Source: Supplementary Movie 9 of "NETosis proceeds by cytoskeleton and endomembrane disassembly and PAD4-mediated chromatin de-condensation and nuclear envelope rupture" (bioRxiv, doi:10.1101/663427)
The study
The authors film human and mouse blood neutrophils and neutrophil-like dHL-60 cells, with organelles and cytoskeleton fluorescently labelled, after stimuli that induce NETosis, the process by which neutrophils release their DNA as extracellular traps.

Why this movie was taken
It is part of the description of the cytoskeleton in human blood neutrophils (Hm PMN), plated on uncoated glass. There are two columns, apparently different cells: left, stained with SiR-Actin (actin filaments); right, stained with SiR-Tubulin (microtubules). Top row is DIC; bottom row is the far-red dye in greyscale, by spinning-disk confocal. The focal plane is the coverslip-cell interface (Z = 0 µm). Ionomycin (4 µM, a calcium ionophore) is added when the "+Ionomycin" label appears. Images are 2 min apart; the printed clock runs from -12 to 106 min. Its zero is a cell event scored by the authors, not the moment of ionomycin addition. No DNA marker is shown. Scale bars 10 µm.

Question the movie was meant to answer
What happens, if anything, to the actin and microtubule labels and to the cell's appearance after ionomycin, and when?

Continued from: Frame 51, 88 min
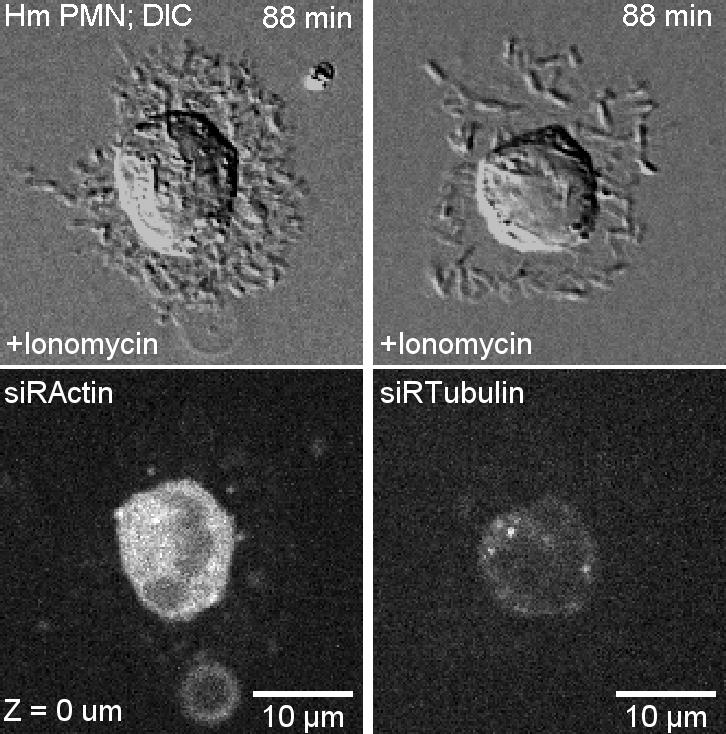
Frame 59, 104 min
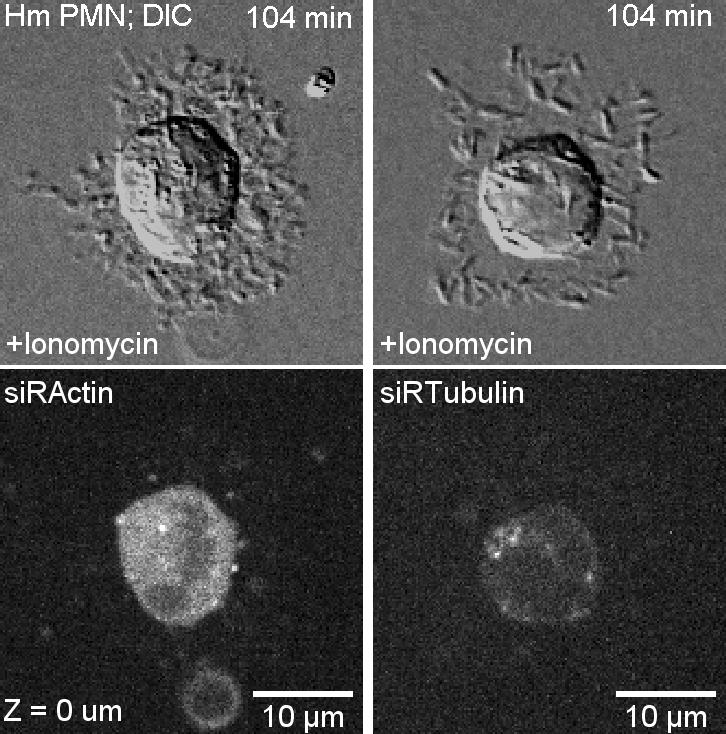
Both neutrophils remain collapsed, intact-looking bodies about 94-112 minutes after ionomycin, with slow biochemical decay but no recovery of either cytoskeleton. The left cell's diffuse SiR-Actin keeps falling gradually, and its crescent and lower gaps lose contrast because the surrounding signal fades toward theirs, not because label enters them. Filament disassembly or leakage of actin and dye could drive this; the red-cell ghost also dims slightly, so bleaching remains a contributor. One inner punctum becomes prominent by about 96 min and holds its place, probably a stable actin aggregate emerging from the haze and not renewed network assembly.

In the right cell, SiR-Tubulin puncta cluster along the same rim and vary in number, still without microtubules. Its upper ridge rounds slightly, as a soft body with little internal support might. Adherent remnants stay fixed around both cells, and neither body visibly ruptures. Without a DNA marker, DNA release can be neither shown nor excluded.

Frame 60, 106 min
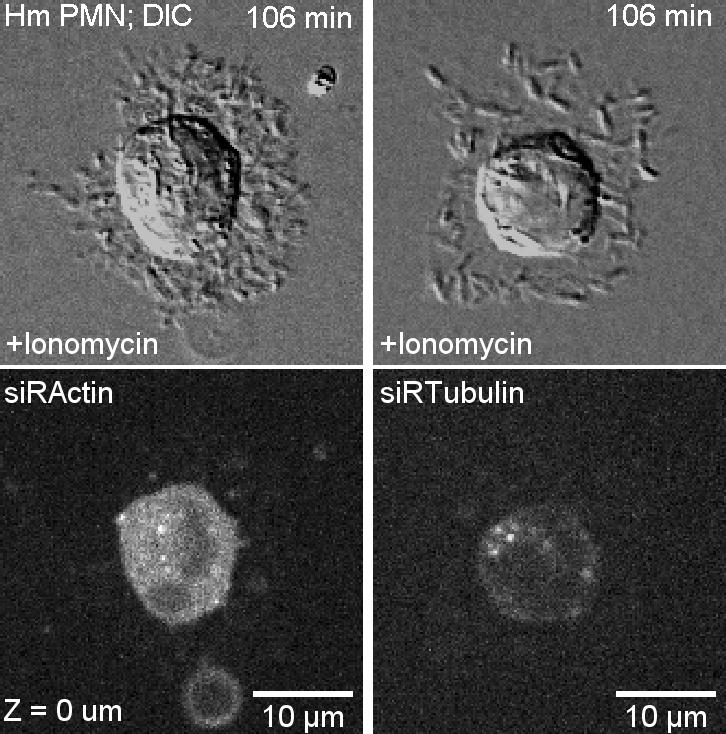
Neither neutrophil visibly changes state in these last 2 min, about 112-114 minutes after ionomycin, so the collapsed condition is stable on this timescale. The left cell's diffuse SiR-Actin and label-poor gaps stay much as they were; its inner punctum persists, supporting a stable actin aggregate, while fainter specks come and go within noise. In the right cell, SiR-Tubulin puncta remain clustered along the same rim without growing microtubules. Its body and the remnants around it shift together by about 0.3 µm, so this is field drift and not cell movement.

Across the movie, ventral actin organisation goes first, within minutes, alongside contraction of the body. Beading of the membrane left on the glass follows, complete by 0 min in the left cell and a few minutes later in the right. Microtubules are mostly gone by about 12 minutes after ionomycin and lose visible organisation by about 30, though the order of the two networks compares two different cells. Other work on neutrophils also places actin disassembly before microvesicle shedding (PMC7502743). Neither network recovers, probably because sustained calcium and failing metabolism prevent reassembly. Both bodies still look unruptured, and the adherent remnants stay on the glass; without a DNA marker, chromatin release remains untested.

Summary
Adherent neutrophils keep their shape through actin turnover, myosin tension and microtubules radiating from a centrosome. Before ionomycin (-12 to -8 min), the left cell rearranges ventral actin clusters and the right cell moves its centrosome and microtubules. Ionomycin enters between -8 and -6 min; the calcium rise it should cause probably activates severing proteins, myosin II and perhaps calpain. By -2 min, actin clusters have given way to diffuse signal, and both bodies have contracted into mounds, leaving membrane on the glass. That membrane breaks into beads by 0 min in the left cell and from about 4 min in the right, probably the shedding of microvesicles that defines the clock's zero. Around 0 min, SiR-Actin saturates without visible filaments and microtubules begin to break up; by 4 min little more than the centrosome and two rods remain, by 14 min three puncta, and by 22 min haze. Rounded internal cavities, probably vacuoles, merge and then collapse (28-38 min left, 64-72 min right), and tubulin haze shifts to the rim of the right body. The bodies stay slack without visible rupture. SiR-Actin falls out of saturation from about 54 min, and SiR-Tubulin puncta persist at one rim without growing microtubules. Neither network recovers by 106 min.

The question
The movie answers partly: it is clear for the sequence in these two cells, weak for cause and generality. Ventral actin organisation is disrupted within 2-4 min of ionomycin and gone by -2 min, as the body contracts (frames -6 to -2). The left margin is fully beaded at 0 min. Microtubules persist at -2 min, break down from 0 min, are mostly gone by 4 min and lack visible organisation by 22 min. Actin therefore appears to go first, but in different cells; other work on neutrophils also places actin disassembly before microvesicle shedding (PMC7502743). The SiR-Actin surge at 0 min shows that brightness does not equal intact filaments. With one plane, one cell per dye, and no vehicle control or DNA marker, focus, drug specificity, nuclear decondensation and DNA release remain unresolved. Steady fading of the red-cell ghost shows that bleaching contributes to the late loss of SiR-Actin.

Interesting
1. SiR-Actin surges as actin structure disappears (-2 to 4 min). Phalloidin in fixed human neutrophils falls after ionomycin (PMC7502743), which favours more dye uptake or retention over new filaments. I am confident of the surge, not its cause. A membrane-impermeant dye during imaging, with phalloidin staining of the same cells, would test it.

2. Membrane left by the retracting cells beads into vesicles (-2 to 14 min), then becomes short rods (from about 24 min left, 40 min right). Most pieces stay attached to the glass. I am fairly sure of the shapes; a focus change could contribute to the rods. A membrane dye, annexin V and electron microscopy, with and without calpain inhibition, would test it.

3. The crisp rounded bodies inside both cells may be vacuoles and not nuclear lobes: they form by merging and shrink, and a similar cavity in this study's DNA-stained human neutrophil holds no DNA. The later label-poor centre in the right cell (about 10 to 38 µm² from 24 to 56 min) could instead be a spreading nucleus. Confidence is moderate for the vacuoles and low for the nucleus. A DNA dye and a fluid-phase marker in several planes would separate them.

4. The neighbouring red cell becomes spiky, then spherical, and lyses between 4 and 6 min, while neither neutrophil visibly bursts. Neutrophils may tolerate calcium injury better, but this is one such cell. Purified co-cultures with impermeant dyes, with or without external calcium, would test it.

